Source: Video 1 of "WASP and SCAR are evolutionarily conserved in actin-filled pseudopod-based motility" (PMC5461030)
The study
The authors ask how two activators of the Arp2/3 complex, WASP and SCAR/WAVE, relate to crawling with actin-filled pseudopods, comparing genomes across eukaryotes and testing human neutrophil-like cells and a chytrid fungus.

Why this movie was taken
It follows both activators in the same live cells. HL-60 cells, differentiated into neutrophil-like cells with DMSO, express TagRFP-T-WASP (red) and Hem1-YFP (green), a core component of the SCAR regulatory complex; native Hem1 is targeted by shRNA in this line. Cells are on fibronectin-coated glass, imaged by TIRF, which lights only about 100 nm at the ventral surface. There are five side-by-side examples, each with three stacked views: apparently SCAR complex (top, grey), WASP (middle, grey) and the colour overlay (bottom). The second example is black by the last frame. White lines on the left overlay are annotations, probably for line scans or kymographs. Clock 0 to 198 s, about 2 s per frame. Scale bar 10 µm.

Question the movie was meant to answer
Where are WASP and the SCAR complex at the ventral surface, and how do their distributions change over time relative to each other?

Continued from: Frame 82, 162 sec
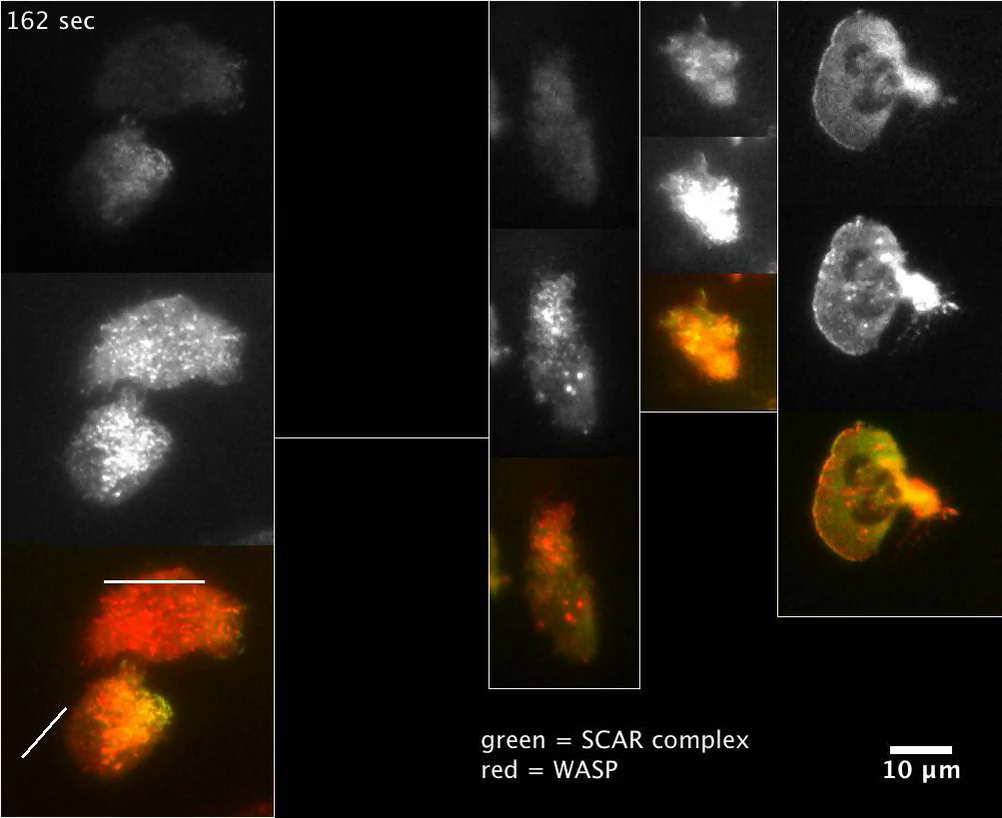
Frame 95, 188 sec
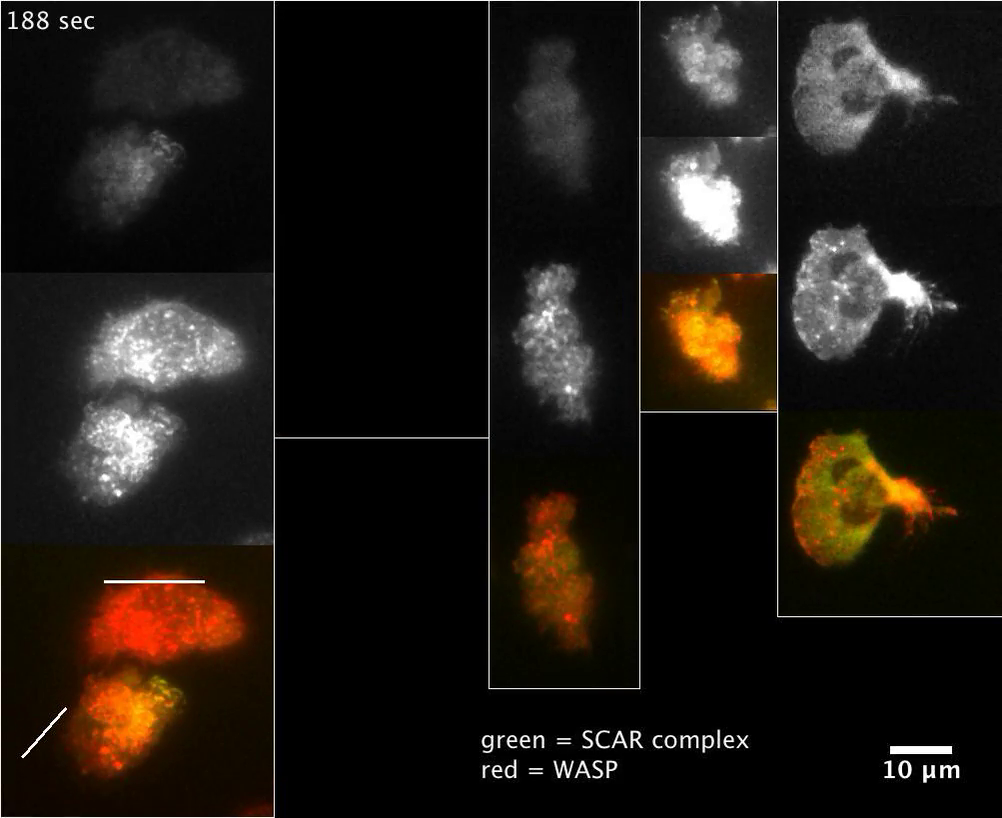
SCAR and WASP part ways at several fronts. The fifth cell advances about another 3 µm at nearly the same pace although its thin Hem1 rim dissolves into diffuse signal; WASP foci persist along the moving edge. A sharp SCAR rim is therefore not needed at every moment, though diffuse SCAR, or actin already polymerizing, could still contribute. Its tail body is drawn forward while the tip stays anchored, lengthening WASP-rich fibres, probably under tension.

The lower cell of the first example shows the converse: its front extends 2-3 µm as a small pseudopod filled with curling Hem1 streaks, with WASP dimmer there and concentrated behind. The upper cell's tip gains its last 1-2 µm as its final marginal Hem1 foci disappear at about 174 s, then stalls and draws back slightly with a smooth edge, its WASP puncta still present.

The third cell continues its reversal more slowly: the old front withdraws another 1-1.5 µm, the new leading end extends about 1 µm, and the cell bulges to one side, all with Hem1 diffuse. Fine WASP puncta spread through the cell, while one bright fixed focus toward the old front persists and its neighbour fades. The fourth cell's thin projection widens into a lobe, briefly edged by Hem1.

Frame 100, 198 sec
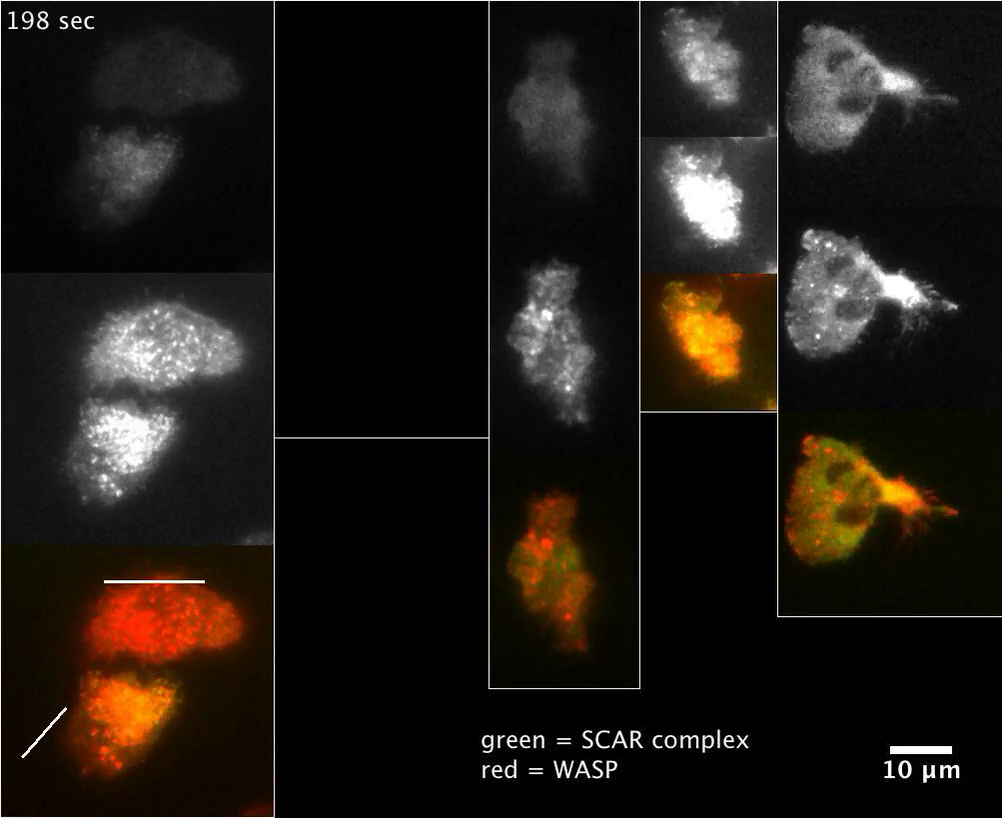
SCAR recruitment fades in the small pseudopod of the first example's lower cell. The curling Hem1 streaks lose about half their strength over 10 s, the Hem1-bearing tip stops and draws back by about 0.5 µm, and neighbouring margin still creeps forward slightly, while dense WASP puncta remain behind it. WASP's presence there does not keep the tip growing, although its activity is not reported. The upper cell stays stalled, with WASP puncta and no Hem1 rim.

The fifth cell gains about 1 µm at its front with Hem1 still diffuse and WASP foci along the edge. Its upper flank pulls in, leaving a WASP-dotted knob, while the anchored tail and its fibres hold. The third cell's two ends now barely move, and it bulges sideways about 1 µm without a Hem1 rim, beside a compact WASP cluster. The fourth cell's lobe widens with both activators.

Overall, sharp SCAR rims are transient and often accompany protrusion, whereas WASP occupies both fronts and persistent ventral puncta. Localization alone cannot establish which activator drives each advance.

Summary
Neutrophil-like cells crawl by extending pseudopods whose branched actin is built by Arp2/3, which WASP and the SCAR complex activate. At 0 s, Hem1 marks arcs at some margins, while WASP mostly occupies broader ventral patches or puncta. By 26-52 s the second cell builds a pseudopod rimmed by both proteins, and the third, after extending both ends at first, keeps one front. By 74-94 s both keep advancing as their sharp Hem1 rims give way to diffuse signal, the second cell at a faster pace than before. The third cell's rim returns briefly around 108 s; the second cell's recording ends by 110 s. The fifth cell lays down a new contact on fresh glass from about 74 s, which joins the old one at 118-124 s and becomes an advancing front with a WASP-rich tail by 162 s. The third cell reverses after 136 s: its front withdraws, its former rear extends and its WASP puncta concentrate there. In the first example, the lower cell extends a pseudopod with Hem1 streaks by 188 s, which weaken as its tip stops by 198 s. Throughout, WASP puncta persist or turn over behind the fronts.

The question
The movie answers this partly. Both activators can share advancing margins, as in the second cell at 26-52 s and the fifth at 136 s; where a clear rim exists their peaks lie within about 0.2 µm, so no reliable spatial offset is resolved. Their distributions differ elsewhere. Hem1 forms thin, transient arcs or streaks (0, 52, 108 s). WASP also forms rim foci, ventral puncta and tail accumulations (74, 108, 162 s), and often remains after sharp Hem1 disappears (162-198 s). The fourth cell shows more extensive overlap. No consistent order of arrival is established. Hem1 often marks protruding sites, but it can flare with little advance (first example's lower cell, 114-122 s). Brightness also depends on membrane-glass distance and probably bleaching, although the third cell's returning rim argues against bleaching alone. Localization does not measure activity or necessity.

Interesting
1. In the second cell (74-108 s), many WASP puncta hold their positions on the glass while the front moves past. Similar puncta in HL-60 cells depend on substrate engagement, respond to inward membrane curvature and, toward the front, lie apart from clathrin (PMC8719638), so substrate-linked actin is likelier than endocytosis. Immobility is fairly certain, identity here is not. Imaging WASP with actin, clathrin and adhesion markers, plus photobleaching recovery, would test this.

2. Fronts advance without a sharp Hem1 rim (second cell, 74-108 s; fifth, 174-198 s). The second cell even speeds up, from about 7 to 10 µm/min, as its rim fades from about 60 s. WASP, diffuse SCAR or existing actin could sustain this, or a lower load from the rear could allow it. I am confident of the dissociation, but not of its cause. Acute inhibition or degradation of each activator, with Arp2/3 and actin imaging, would separate these.

3. The third cell reverses direction at about 136-148 s without a sharp Hem1 rim at either end, and small WASP puncta multiply in its rear before that end extends. WASP might help prepare the new front, or simply report an upstream polarity switch or closer contact. I am confident of the reversal, not of WASP's role. Imaging active Cdc42 and Rac with both activators and a membrane marker, in cells with and without WASP, would test it.

